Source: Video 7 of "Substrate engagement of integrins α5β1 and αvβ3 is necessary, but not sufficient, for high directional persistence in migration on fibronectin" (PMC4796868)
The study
The authors plate fibroblasts on surfaces coated with the matrix proteins fibronectin or vitronectin, or with integrin-selective ligands, and compare cell shape, adhesions, edge dynamics and migration, focusing on integrins α5β1 and αvβ3.

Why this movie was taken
It is one of a pair of close-up movies of the cell edge, one per coating; this one is vitronectin. A wild-type REF52 rat embryonic fibroblast sits on glass coated with 10 µg/ml vitronectin, in medium with 10% serum at 37 °C, with no inhibitor mentioned. Imaging is phase contrast (63x oil objective), with no fluorescent marker. The left panel shows the whole cell; the narrow right panel appears to be an enlargement of its right-hand edge, though the legend does not say so. Filming began about 4 h after seeding. The printed clock (min:sec) runs from 00:00 to 10:00 over 76 frames, about 8 s apart. Scale bar 10 µm (left panel).

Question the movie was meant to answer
Where along the cell edge do lamellipodia form on vitronectin, and how does the edge move over time?

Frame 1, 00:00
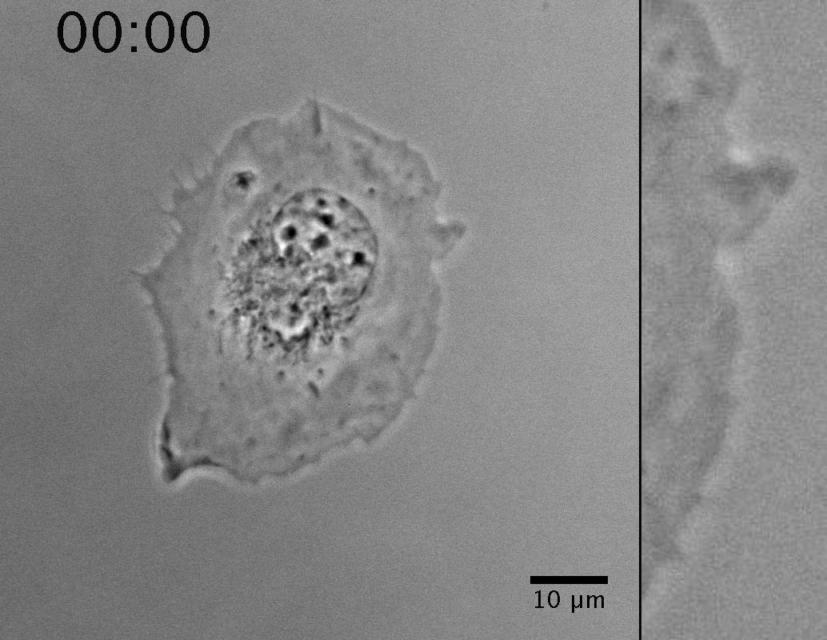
This rat fibroblast has settled on vitronectin, which it grips mainly through αv integrins such as αvβ3. Inside the cell, talin and vinculin link the bound integrins to actin. In fibroblasts generally, Rac and Arp2/3 build branched actin that pushes out a lamellipodium, while myosin II pulls the network rearward; an edge advances where polymerisation outpaces that flow and new adhesions hold. The movie asks where this balance tips toward protrusion on vitronectin, and how long each protrusion lasts. Serum and the cell's own secretions could add other ligands, so αvβ3 need not be acting alone.

Four hours after seeding, the cell is well spread, roughly 40 by 50 µm, with its nucleus, dark nucleoli and granular organelles gathered centrally and a thin, organelle-poor lamella around them. It has no single broad front. The margin between the pointed corners on one flank curves inward, suggesting contractile tension between anchored adhesions, and the fine spikes nearby are filopodia or retraction fibres. On the opposite flank, a narrow lobe reaches about 3–4 µm beyond its neighbours. Its phase-dark tip is probably thicker, as in a small lamellipodium starting to ruffle, but one frame cannot show whether it is extending or withdrawing.

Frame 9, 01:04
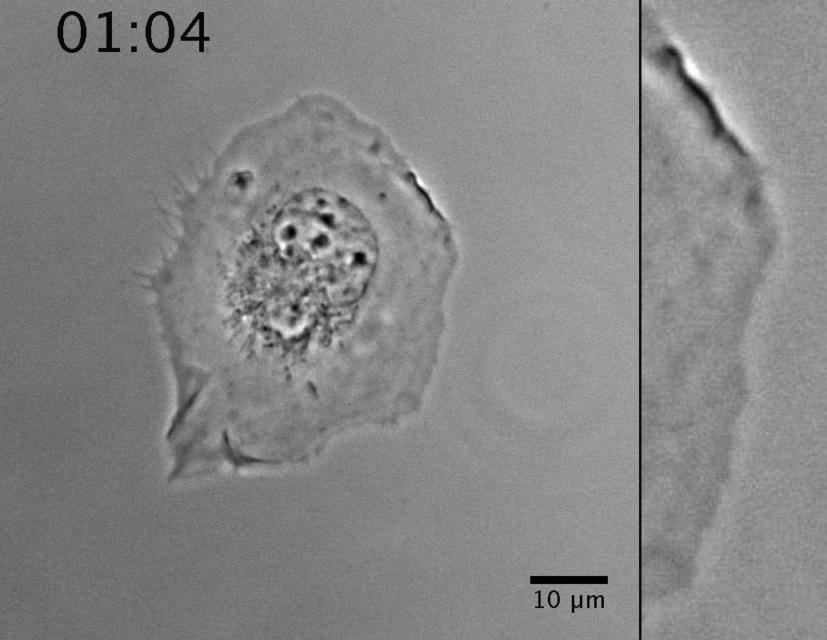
The cell is making short-lived, local protrusions and folding them back as ruffles, rather than building one steady front. The isolated lobe was on its way out: its tip shortened and turned phase-dark by 00:24, suggesting that the thin sheet lifted or folded. By 00:32 the flank beside it, toward the top of the cell, carried an irregular lip with folds behind it. By 00:56 the outline had smoothed, and the margin just on the other side of the old lobe had filled outward by about 2–3 µm. At 01:04 a sharp dark ridge about 8 µm long marks a strong ruffle along this flank. Probably, branched actin pushed the edge faster than new adhesions could secure it, so the sheet lifted, though adhesions are not visible here.

The strongest early folds stood at the pointed lower corner, called the rear corner here only as a landmark, since no direction of travel defines a rear. One, 8–10 µm long, sharpened along the spiky flank above it by 00:08–00:16, and another formed on the lower margin by 00:24–00:32. By 01:04 both are partly inside the cell, with fresh flat sheet around the tip, so they are probably ruffles, and tension is not the whole story there. The lower margin has drawn in by about 1–2 µm.

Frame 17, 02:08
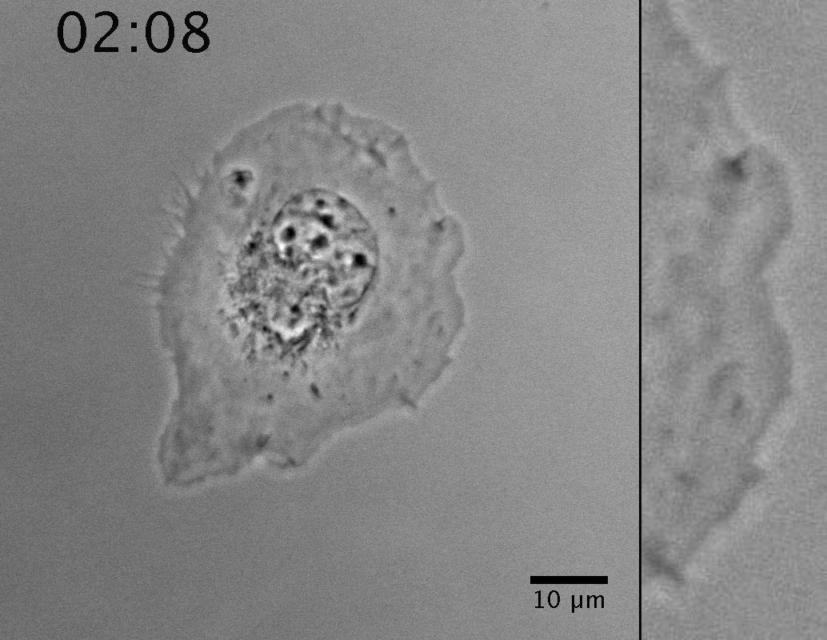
The cell is renewing its edge in patches: as one ruffle collapses, fresh lamellipodium extends beyond it. The strong ruffle held until 01:12, but by 01:28 a thin lip had emerged outside its upper end, and by 02:08 only a dark spot remained inside a new rounded lobe. The ridge shifted little, so it came to lie inside the cell largely because the edge re-formed ahead of it. Probably Arp2/3-driven assembly restarted at the membrane while the folded actin disassembled.

A second ruffle, on the flank near the top of the cell, was prominent by 01:36–01:44 and then broke up as the margin filled out beyond it. The side margin below the first ruffle advanced about 2 µm without a strong ruffle, leaving scallops, so protrusion there outpaced retraction locally.

At the rear corner, the flank band had dissolved by 01:28 as flat sheet squared off the tip, but the lower-margin fold shrank more slowly. It persisted as an L-shaped fold about 3 µm long to 01:52, holding a notch in the margin, and was a dark smudge by 02:08. Both behave as transient folds rather than stable stress fibres. The fine spikes on the opposite flank persist, with little lamellipodial advance there.

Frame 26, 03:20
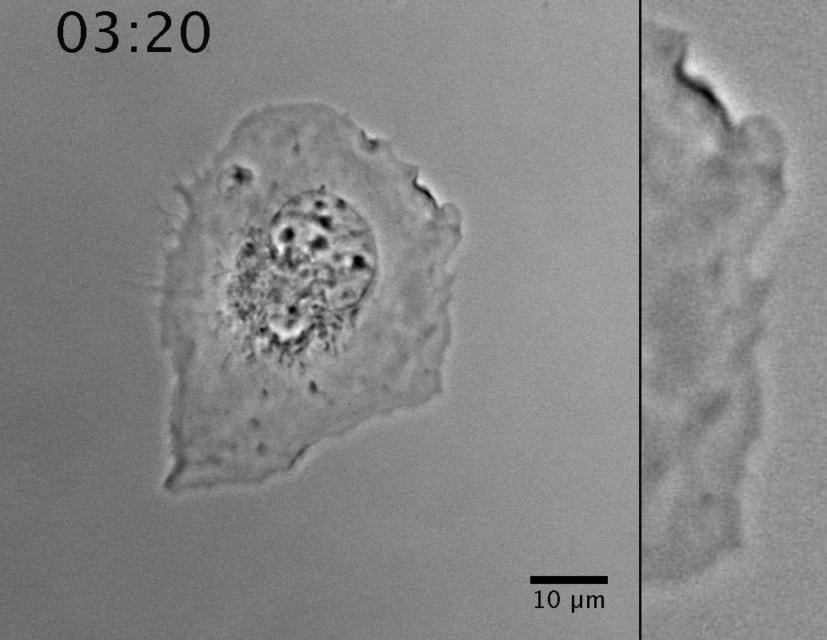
The cell is still advancing in patches that stall and fold, so protrusion and retraction roughly cancel. By 02:24–02:32 lamellipodium had filled the notch between the two side lobes, making one smooth margin. That front darkened at its upper end by 02:40, narrowed to a spiky point by 02:56, and gave rise to a new rounded lobe by 03:12, so each patch lasts under a minute or so. Meanwhile the middle of this flank drew back about 2 µm as the corner below it filled outward by 1–2 µm.

A strong ruffle, about 5–6 µm long, formed just above the new lobe after 02:56 and sharpened by 03:20. It lies on the margin with no lip beyond it, so the edge itself has probably lifted where adhesion failed, while the neighbouring lobe stays flat. The residue of the earlier ruffle had faded by 02:56, consistent with actin disassembly.

Elsewhere, the lower notch near the rear corner filled by up to about 2 µm within 16 s. The rear corner itself narrowed through another fold: a sharp ridge about 7 µm long stood along its flank at 02:48 and had gathered to a dark spot near the tip by 02:56. That rapid sequence looks more like a sheet lifting and collapsing than steady contraction alone.

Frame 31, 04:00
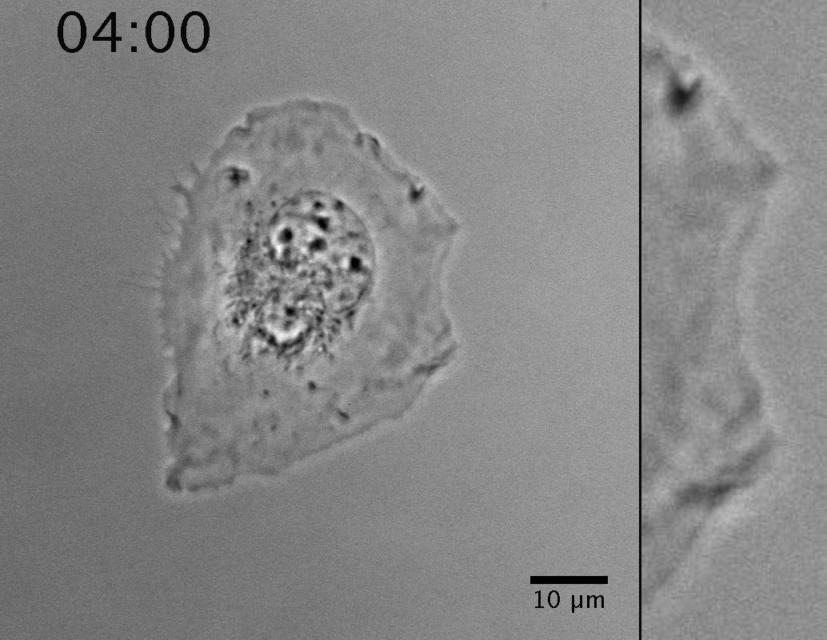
The cell is running another cycle of fold, collapse and re-extension, while the flank below it shifts from protrusion to retraction. The strong ruffle stayed sharp but kinked until 03:44, then collapsed within about 16 s to a compact dark spot. A flat margin now lies about 1 µm beyond it, repeating the first ruffle's sequence: the fold probably loses its actin while assembly resumes at the membrane.

The rounded lobe beside it narrowed to a point by 03:44. The margin below the point drew in by about 1 µm, and its scallops merged into a smooth inward arc. Actomyosin tension between two adhesive corners would produce this shape, though falling polymerisation could contribute.

At the arc's lower end, a new ruffle appeared by 03:36 and strengthened by 03:44–03:52 as the old lower corner was cut back and a new corner formed higher up. Meanwhile the adjoining lower margin filled out by 1–2 µm, so activity has again moved sideways rather than forming one front.

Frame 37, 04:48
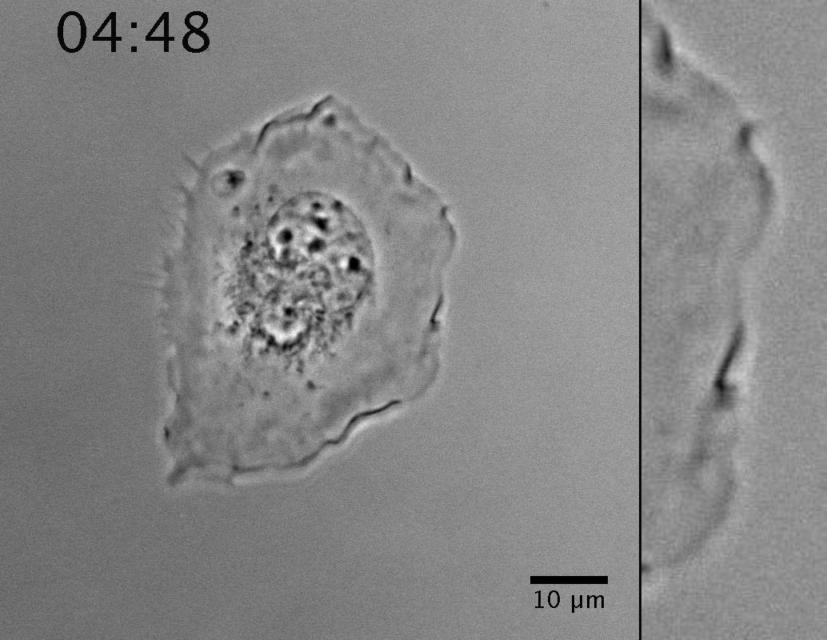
The cell is now folding back much longer stretches of its edge, while small patches still re-extend. The lower margin, filling out a minute ago, drew in by about 1 µm. A dark ridge became conspicuous there by 04:40 and ran for over 20 µm by 04:48. A second ridge, about 10 µm long, built up from about 04:08 beside the top of the cell as the rounded shoulder was cut back by up to 2–3 µm, leaving a sharp apex. Probably the lamellipodium lifted along both stretches as adhesion failed and rearward flow overtook assembly. Their overlapping timing could reflect a shared rise in contractility, but it may be chance.

The side corner that had just formed was short-lived: it collapsed by 04:08 into two folds. From 04:24 a flat lip emerged past the lower fold, which faded as a rounded lobe formed, whereas the upper fold sharpened into a ridge about 4 µm long. Neighbouring patches a few micrometres apart thus follow opposite phases, so protrusion is controlled locally here.

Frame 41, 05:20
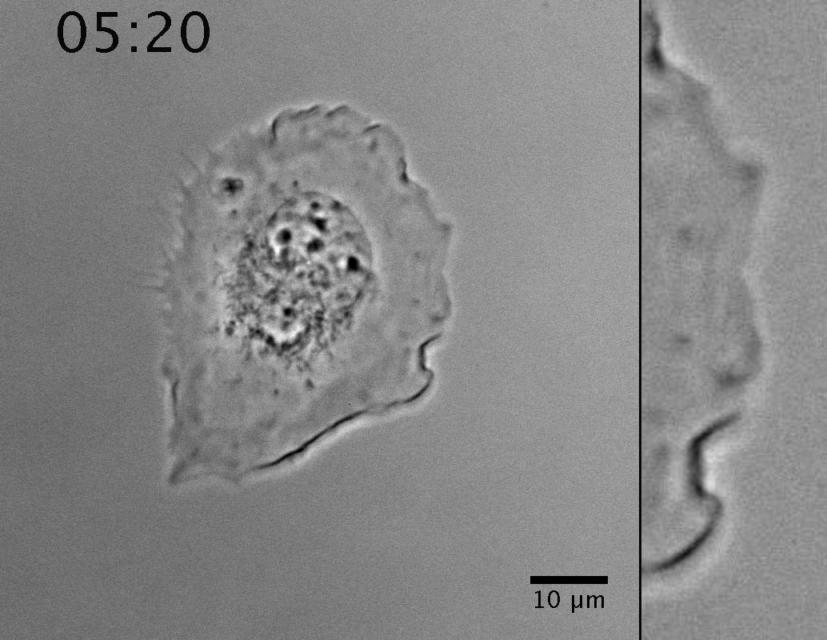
The cell's two neighbouring side patches have swapped phases, which supports local control of protrusion. The ridge on the upper patch collapsed to a dark spot by 05:04 as flat lamellipodium filled out about 1 µm beyond it. The rounded lobe below, flat at 04:48, darkened and straightened by 04:56. It buckled by 05:04 and drew in by 1–2 µm, leaving a sharp, ridge-lined notch by 05:12. Probably, weakly anchored lamellipodium lifted and was pulled back by retrograde flow, while adhesion held on either side.

By 05:20 the ridge has spread around the lower corner and joins the long fold on the lower margin, whose middle retreated another 1–2 µm and became smoother, as expected under tension. Another fold, about 7 µm long, stands on the flank beside the rear corner. The top of the cell did the opposite: its ridge broke into short arcs and the pointed apex gave way to a broad, scalloped front, whose side nearer the active flank filled outward by 1–2 µm. This divergence weakens the idea of a sustained, cell-wide rise in contractility.

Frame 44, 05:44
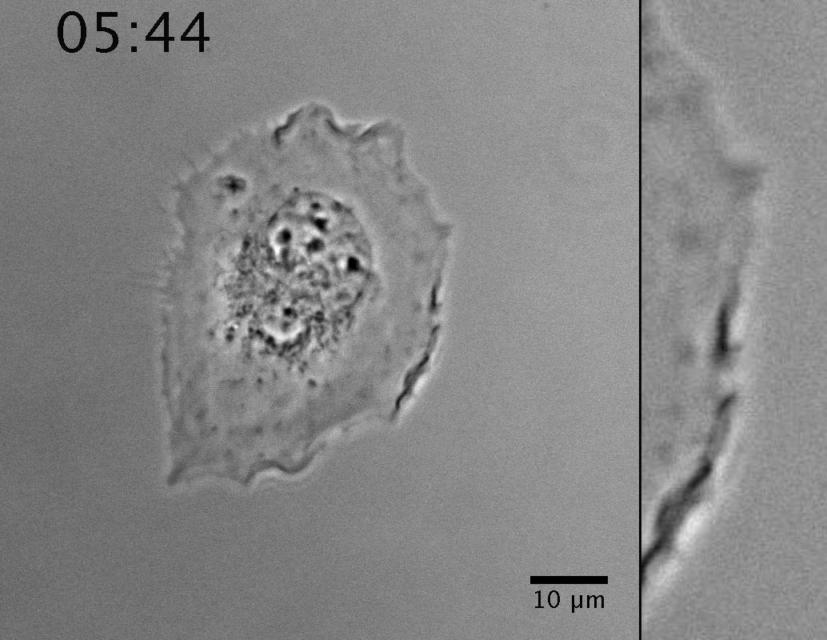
The cell has again exchanged protrusion for retraction between sectors. The long fold on the lower margin broke up by 05:28 and was gone along most of its length by 05:36, as flat lamellipodium spread outward. By 05:44 this forms a rounded lobe up to about 2–3 µm beyond the old edge. A fold over 20 µm long thus did not commit that margin to retreat; branched actin assembly probably restarted along it.

The upper side patch, flat at 05:20, folded within 8 s and drew in by about 1–1.5 µm. Below it, the notch partly refilled while the lower corner was cut back under a thickening ridge, so both patches now fold along one smoother arc. Retraction can therefore spread across neighbours, perhaps through shared tension, rather than always alternating.

At the top, the scalloped front split: its middle withdrew about 3 µm between two corners that stayed out, consistent with adhesion holding there. The fold near the rear corner also faded.

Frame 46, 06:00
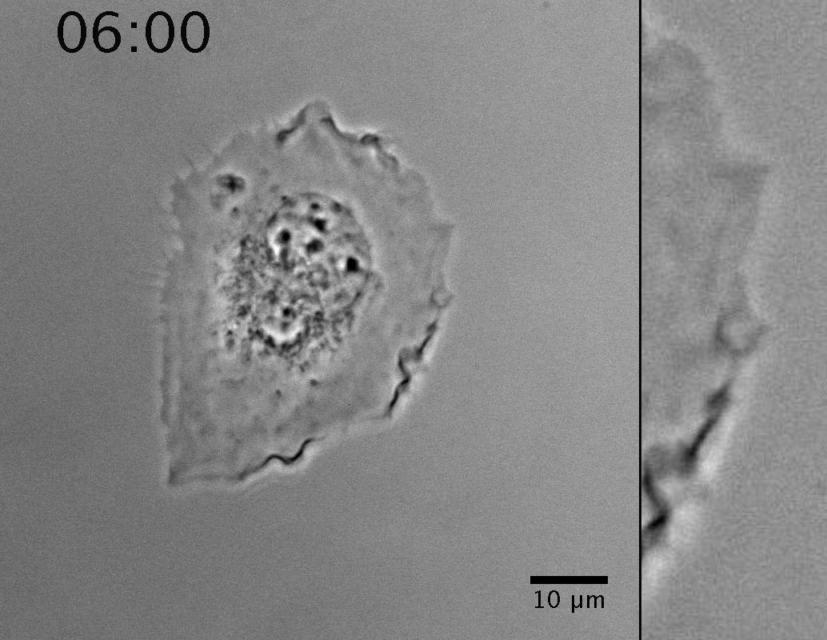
The cell is protruding and folding at the same time on adjacent parts of its edge. The newly extended lobe on the lower margin was brief: it darkened by 05:52 and by 06:00 had become a sharp, wavy ridge about 10 µm long, drawn in by 1–2 µm. Probably the fresh sheet lifted before its adhesions matured. The shallow notch beside it, toward the rear corner, filled out slightly.

The upper side patch reversed the other way. Flat lamellipodium advanced about 1 µm to a point while its fold opened into a faint ring roughly 2 µm across. This may be a curled ruffle or a forming macropinosome, but no internalisation is seen. Just below, the long fold buckled, its middle drawing in by 1–2 µm, so the shared arc broke into opposite phases again.

At the top, one of the two projecting corners collapsed under a ridge, whereas the apex stayed out. Any adhesion holding that lost corner was therefore short-lived.

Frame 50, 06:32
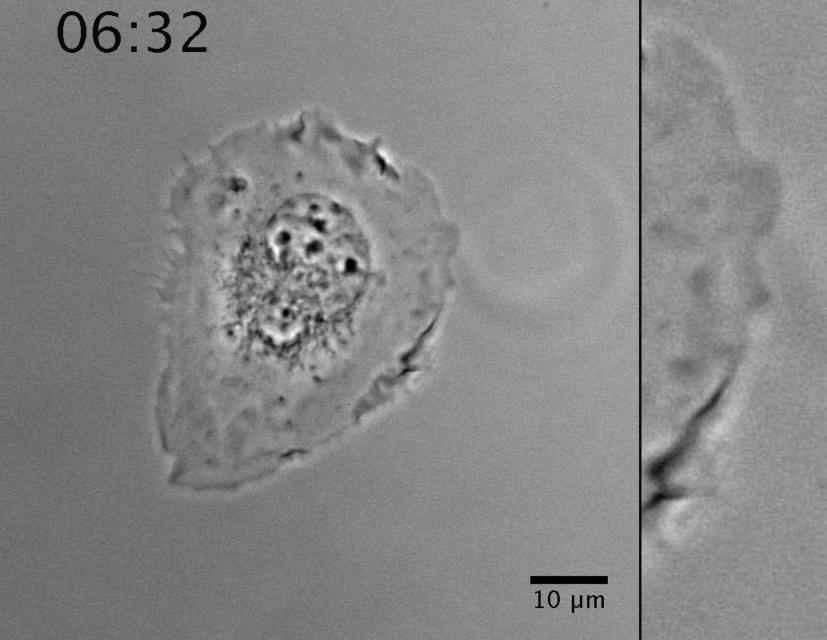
The cell is mostly re-extending where it had just folded, and protrusion now extends along the spiky flank opposite. Beside the rear corner, where folds have come and gone, that flank's margin bulged outward by about 1 µm by 06:16. Farther up, toward the top, flat sheet is also advancing among the spikes by about 1 µm, without ruffling; this is the first clear gain on that shoulder. The lower margin's wavy ridge lengthened at 06:08 but was fading by 06:16, leaving a dark remnant as flat sheet filled out by roughly 1 µm.

The ring in the upper side patch opened by 06:08 and was gone by 06:16, leaving no distinct vesicle, so it was more likely a curled ruffle than a macropinosome. Above it, a point broadened into a rounded lobe.

The buckled fold below persisted, but its lower end broke up from 06:24 as flat lips appeared beyond it. The lower corner was cut back by about 2 µm, perhaps by tension after its adhesion weakened. At the top, the long-lasting apex blunted to a knob by 06:32, while the ridge that had erased its neighbouring corner shortened into a sharp fold.

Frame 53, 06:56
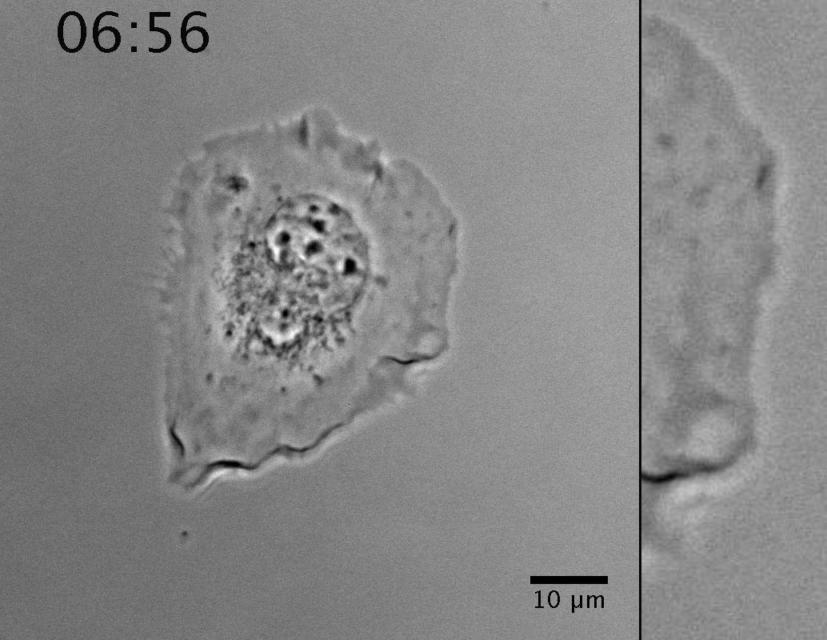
The cell has moved its folding from the side flank to both margins around the rear corner. The flank bulge beside that corner was brief: a short fold marked it by 06:40, and by 06:56 it had withdrawn by about 1–1.5 µm. The lower margin followed, developing a dark line by 06:48 that sharpened into a wavy ridge about 20 µm long as the edge drew in by up to about 2 µm. The corner tip between them barely moved, consistent with an adhesive anchor while the unsecured sheets lifted, though adhesions remain unseen.

On the side flank, the buckled fold loosened by 06:40 and was largely replaced by flat lamellipodium by 06:48. The margin advanced about 2–3 µm to build a new lower corner, probably by renewed branched-actin assembly. The underside of that corner already carries a sharp ridge at 06:56, so protrusion and folding meet within a few micrometres. Higher up, the side lobes merged into a smoother margin, and the top shoulder's fold shrank to a remnant.

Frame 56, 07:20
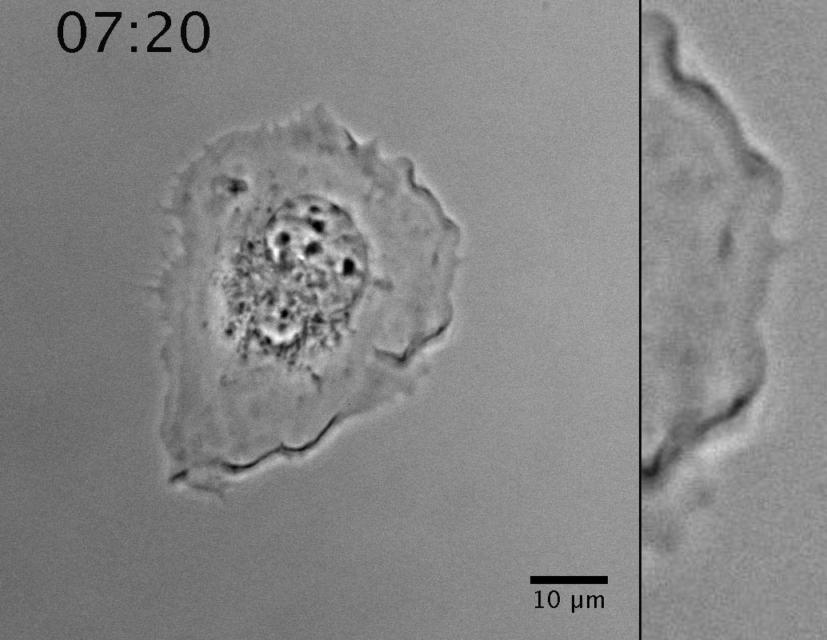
The cell is folding two stretches of its side flank at once, while the sheet around the rear corner re-extends. The smooth upper flank stayed flat until 07:04. A ridge then appeared at its upper end by 07:12 and spread down to the side corner by 07:20, now about 10 µm long, as the edge drew in by about 1 µm. That order suggests lifting that propagates along poorly anchored lamellipodium, through the sheet itself or shared tension.

The newly built lower corner was brief: its underside ridge straightened by 07:12 and cut the corner back by about 2 µm, then buckled as the corner rounded again.

On the other flank of the rear corner, the short fold flattened along the margin by 07:12 and was gone by 07:20, with the edge about 1 µm further out. The lower margin's ridge persists through its middle, but near the corner a flat lip lies 2–3 µm outside it, probably renewed actin assembly. The corner tip still holds its place.

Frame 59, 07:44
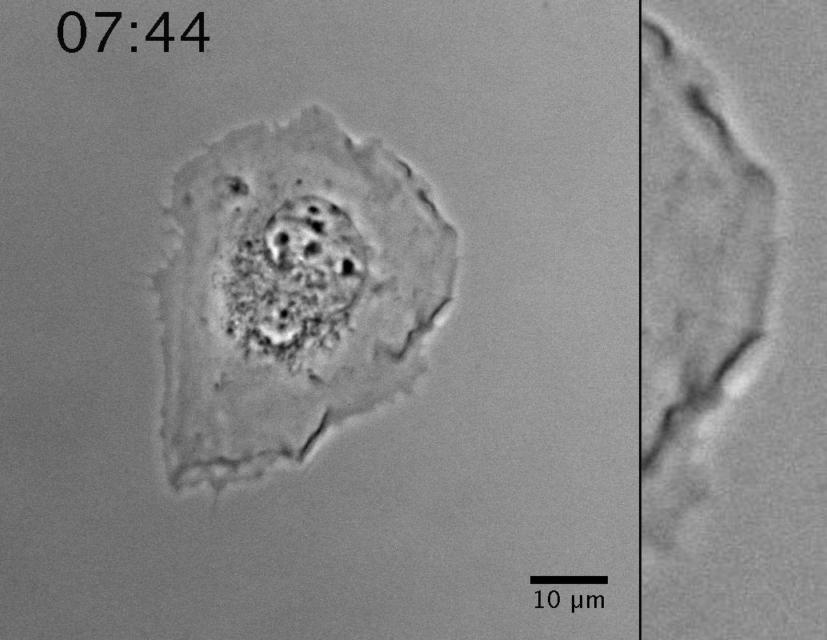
The cell is ending two long folds in patches by re-extending flat sheet past them, while it keeps cutting back the lower corner. The upper flank's ridge stayed sharp to 07:28, began to separate from the margin by 07:36, and by 07:44 is two short remnants with lamellipodium up to about 1 µm beyond. The lower margin's fold faded first toward the rear corner, where the flat lip has spread along the edge. Only a sharp segment, about 6–7 µm long, remains at the far end. Since the fold cleared next to the existing lip, renewed actin assembly probably spreads sideways along the membrane.

At the lower corner, the ridge swept upward and straightened, replacing the rounded corner by 07:36 with a sharp one about 3 µm higher. The notched margin between the two side corners smoothed into a nearly straight edge over the same time, consistent with tension between adhesive corners, though slight filling by protrusion could contribute.

